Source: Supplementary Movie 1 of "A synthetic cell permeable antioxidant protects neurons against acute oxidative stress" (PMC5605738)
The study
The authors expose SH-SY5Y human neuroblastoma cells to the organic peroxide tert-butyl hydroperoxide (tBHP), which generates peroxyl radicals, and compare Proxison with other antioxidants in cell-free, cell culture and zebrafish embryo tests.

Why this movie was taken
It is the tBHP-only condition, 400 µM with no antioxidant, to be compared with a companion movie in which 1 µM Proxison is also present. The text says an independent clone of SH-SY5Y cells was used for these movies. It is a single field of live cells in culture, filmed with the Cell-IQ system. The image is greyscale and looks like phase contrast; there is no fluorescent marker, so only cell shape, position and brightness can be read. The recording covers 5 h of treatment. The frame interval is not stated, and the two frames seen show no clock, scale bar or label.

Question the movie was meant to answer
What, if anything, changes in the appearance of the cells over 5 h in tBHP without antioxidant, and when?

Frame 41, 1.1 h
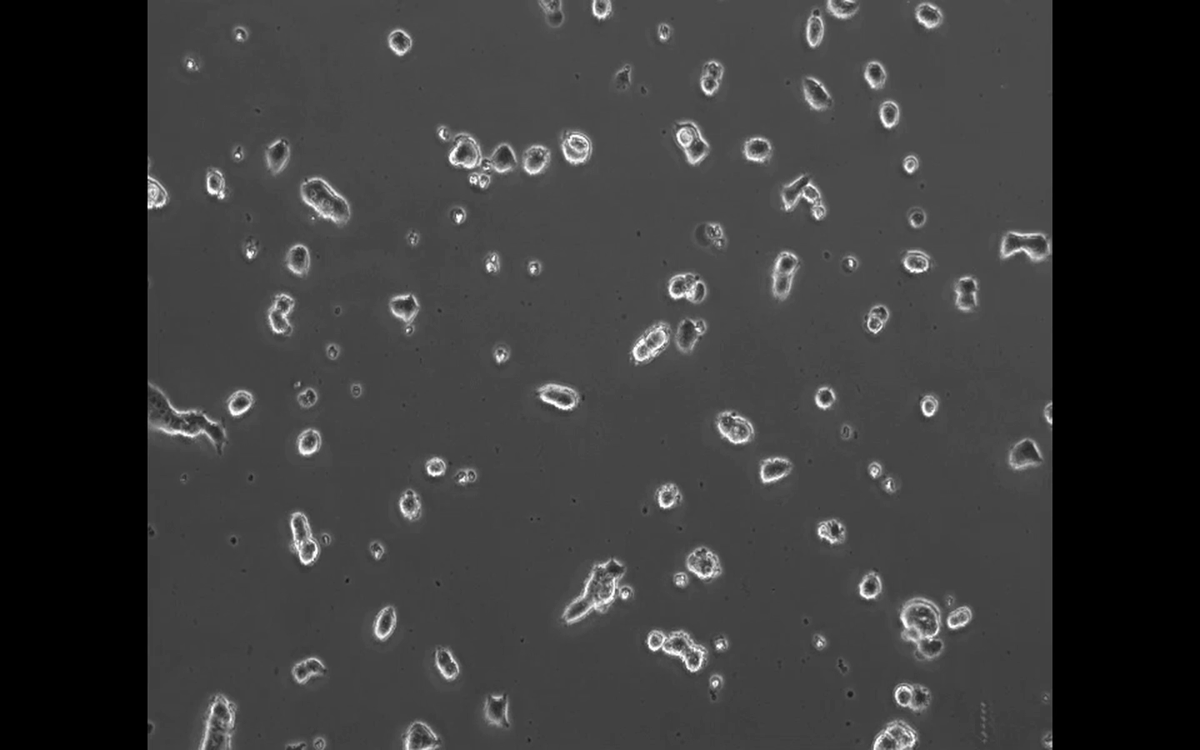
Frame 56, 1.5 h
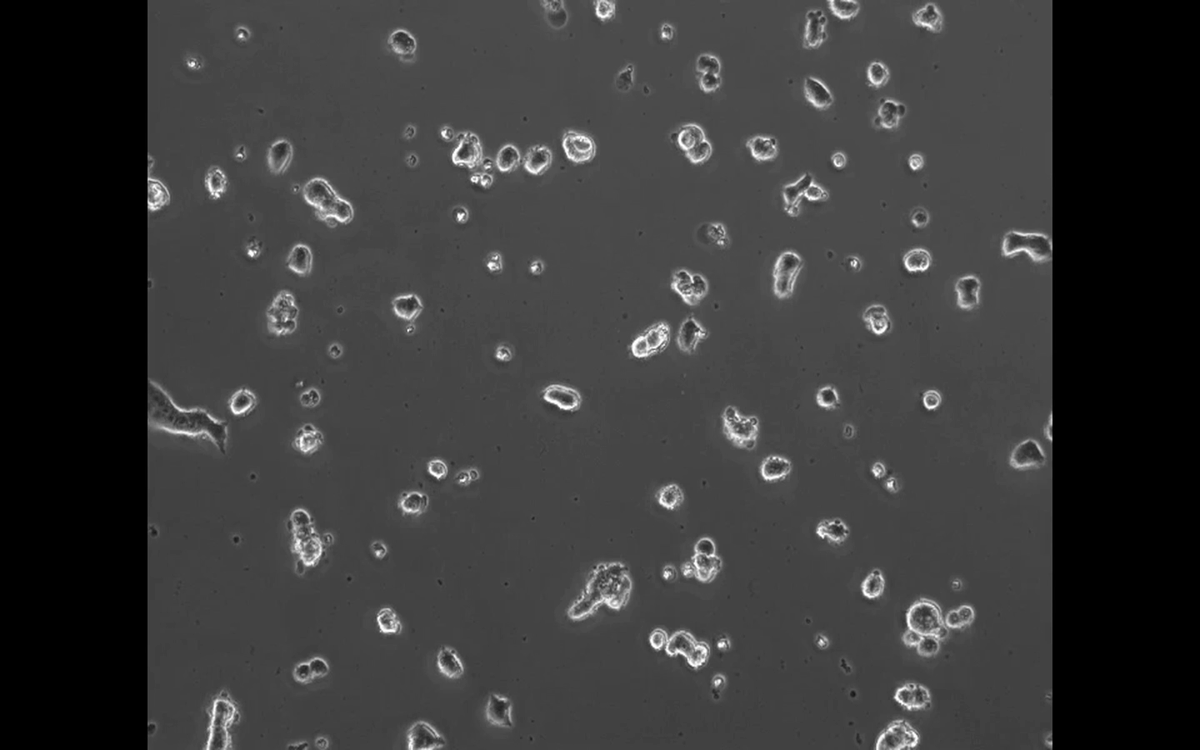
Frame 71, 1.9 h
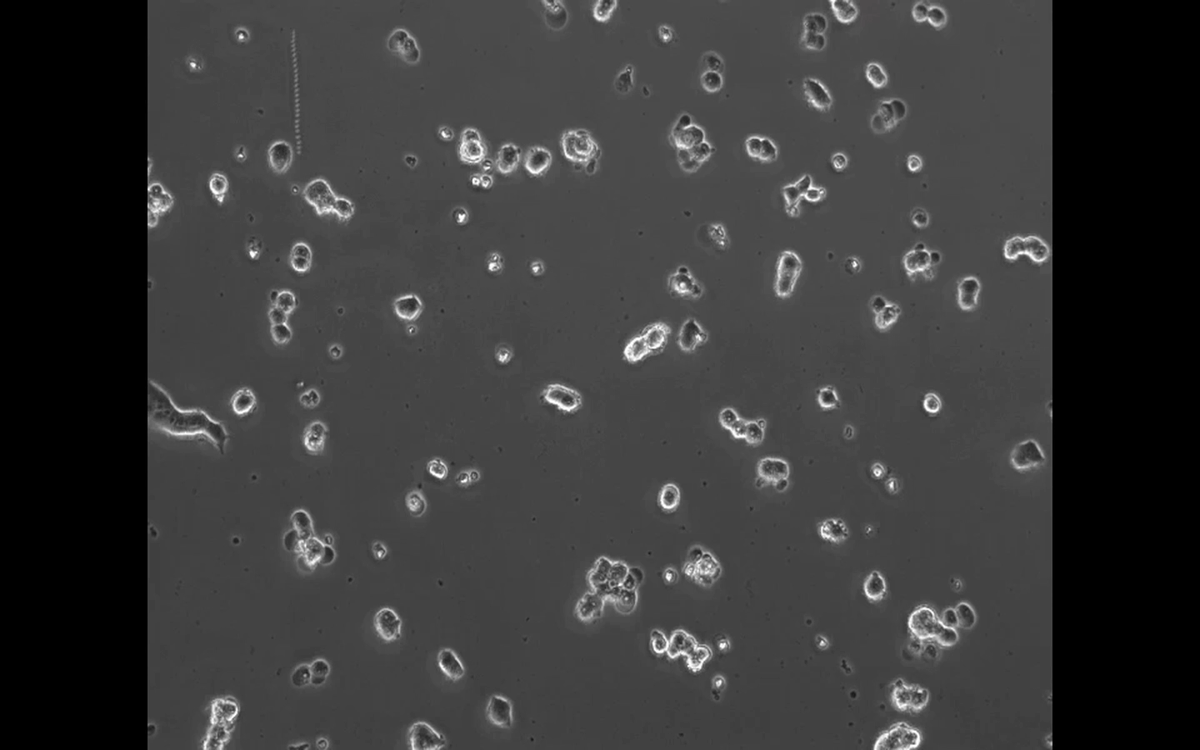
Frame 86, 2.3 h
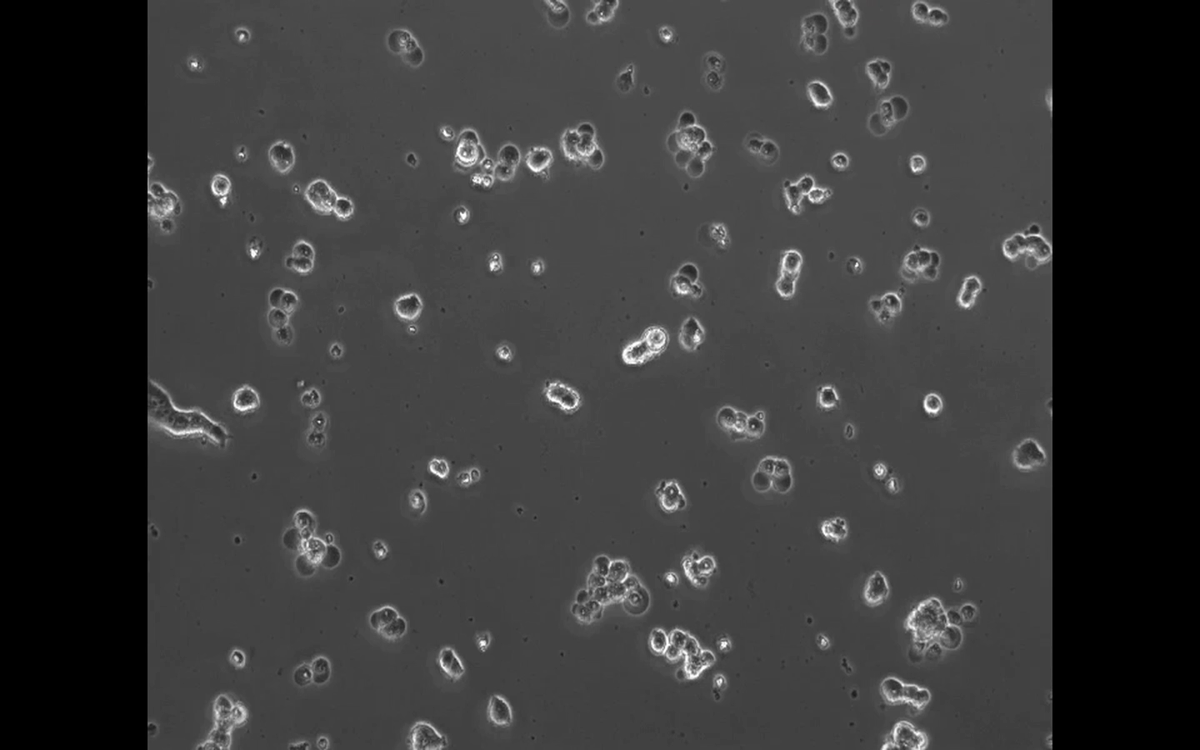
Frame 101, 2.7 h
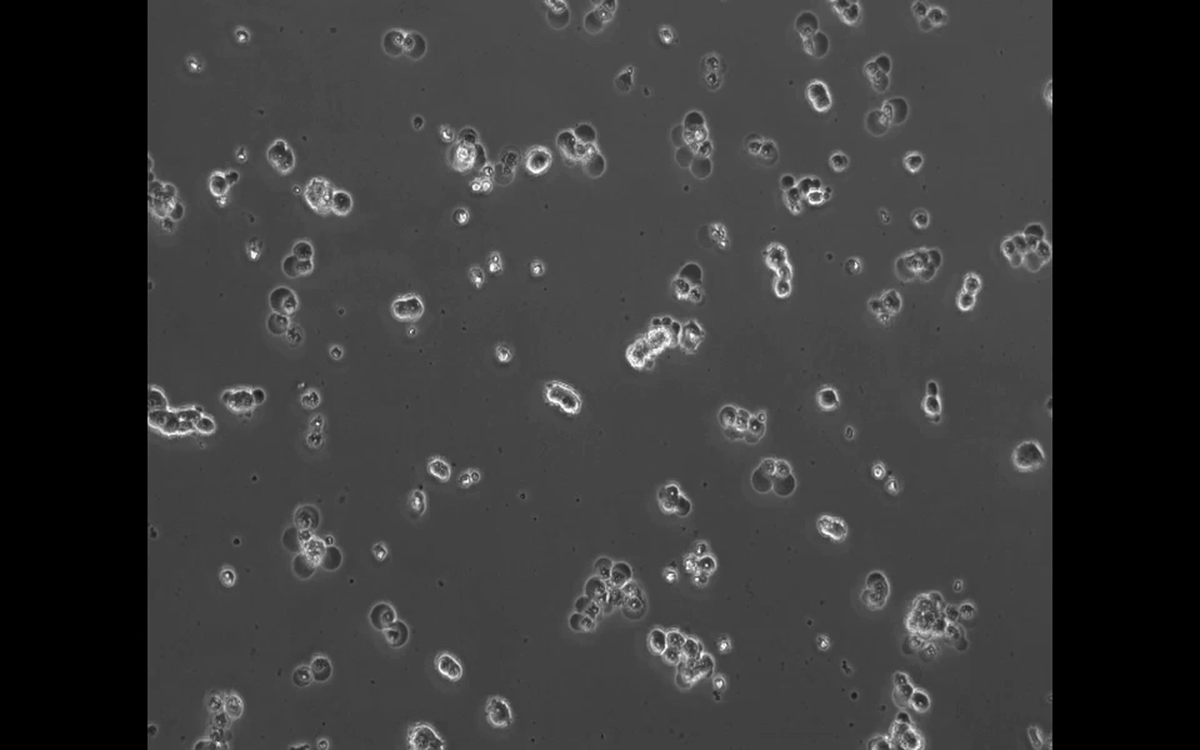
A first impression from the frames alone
A large dark balloon is present in one cell at 1.5-1.8 h and gone by 1.9 h, although the cell persists. Seen: this cell is lobed at 1.1 h. At 1.5-1.8 h it carries one big, smooth, dark lobe about as large as its body. At 1.9 h it is a compact granular body with no balloon and no pale ghost where the lobe was, and at 2.3 h it carries lobes again. Elsewhere, fading balloons usually leave an outline. Established: small blebs retract when actin and myosin reassemble beneath the membrane. Inference: a balloon of this size may have been pulled back or emptied into the body early in the response, so ballooning might be reversible until energy or cortex is lost. Rupture, shedding or rotation of the lobe under the body would look the same at 25 min per image.

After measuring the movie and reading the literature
Early bubble shrinks in steps, not cleanly withdrawn
In one peroxide-treated nerve-like cell, an early surface bubble did not vanish at once: a smaller, paler bubble was still there in the next picture 25 minutes later and almost gone in the one after, while the cell went on bubbling and fading, so the movie does not show that such damage was reversed.

First, what is missing: this movie has no dye, membrane or actin signal and no washout, and one picture per 25 min. Whether any large bleb was pulled back cannot be tested here.

The report is of a large dark balloon on one SH-SY5Y cell in tBHP, present at 1.5-1.8 h and gone without trace at 1.9 h. The file holds 13 exposures, each repeated for 10-15 frames, so the balloon's apparent 20-min life is a single exposure. The lobe itself is real: about 18 px across, dark and brightly rimmed, on a cell that one exposure earlier carried only small blebs.

The clean disappearance is not there. In the very next exposure a dark lobe remains at the upper left of the cell, with a dimmer rim. The dark area is 49, 32, then 4 px in three successive exposures, and the third still has a dark point with a faint halo. A dim rim beside a bright granular body is easily missed at thumbnail size.

Some measurements cut against calling this one shrinking lobe. Its centre shifts about 9 px; the detector that finds it in image 5 fails in image 6; and image 6 is slightly softer. Bleb cycles take minutes, so a new bleb in image 6 is possible. Rotation, leakage and retraction with replacement all stay open.

The cell does not visibly recover: other lobes stand on it in images 6-8 and it ends as a small, dim, lobed remnant. Among 16 hand-picked sites over images 4-8, no large lobe was clearly lost without trace; most grew, persisted or paled. One other, at (876,318), dwindled similarly and one, at (690,285), is ambiguous. Some cells do smooth out before ballooning, for example (670,495).

In the Proxison movie one clump of nine sites viewed shows lobes that are later absent, possibly neighbouring cells. The paper's Supplementary Figure 2 pictures a Proxison-treated cell lobed at 2.5 h and rounder at 5 h, without comment. Its text speaks of blebbing and protection only.

Reversible blebbing is established: SH-SY5Y cells recover from profound blebbing when ethanol is removed, and oxidant dose is said to separate transient from steadily growing blebs. Nothing firm is left as new.

Verdict: lobe confirmed in 1 cell, abrupt traceless loss refuted, reversal untested. Low interest.

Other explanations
These overlap and need not sum to one. 1) Rotation or repositioning of the lobe partly under the body: for, the centre moves and the body rearranges; against, nothing specific, since hiding would also reduce the dark area. About 30%. 2) Active retraction of the first lobe, with a different bleb in image 6: for, blebs can retract in 1-2 min, and some tBHP cells go from lumpy to smooth before ballooning, e.g. (670,495) smooth in image 6, and (690,285) has a dark right-hand lobe in image 4 not clearly recognisable in image 5; against, this cell is never bleb-free in an exposure, and no actin marker exists. About 25%. 3) Leakage or rupture leaving a fading outline: for, rim falls 171 to 105 and a faint halo remains in image 7, and the cell at (710,70) pales leaving outlines; against, the image 6 interior is still dark (53.9), and softer focus may contribute. About 25%. 4) Shedding: no free vesicle of this size seen near the cell in images 6-7, but it could have floated away. About 10%. 5) Focus or compression as the whole cause: under 10%, as shift and loss of dark area exceed it.

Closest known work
Nearest: PMC10329692 (opened by passages): SH-SY5Y and other neuronal lines recover from shrinkage and membrane blebbing after ethanol is washed out. Same: cell line, live imaging, blebbing can reverse. Differs: ethanol, washout, whole-cell recovery; here oxidant stays and the cell deteriorates. PMC6733836 (opened by passages): states, citing Barros 2003 (not opened), that low peroxide gives small transient blebs and high peroxide steadily growing non-retracting ones. Differs: HeLa with hydrogen peroxide; U251 with silver. PMC4632591 (opened by passages): bleb growth 10-30 s, retraction 1-2 min by a re-formed cortex. PMC7817837 (not opened, search abstract only): actin cortex reassembly in retracting blebs. Left as new: nothing firm; only one ambiguous lobe loss under continuous tBHP.

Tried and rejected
Automatic search for rimmed dark lobes lost between exposures: it finds the target in image 5 but not the lobe visible in image 6; most 'losses' shown were whole cells, moved lobes or grown balloons, so its counts (18-52 detections per image) are not used as a rate. Hand check of 16 sites over images 4-8: dark lobes generally grow, persist or pale with an outline; (876,318) has a lobe in image 6 that is smaller in image 7 and faint in image 8, similar to the target; (690,285) is ambiguous between images 4 and 5. Drift rejected: global shifts about 2 px or less. Compression rejected as cause.

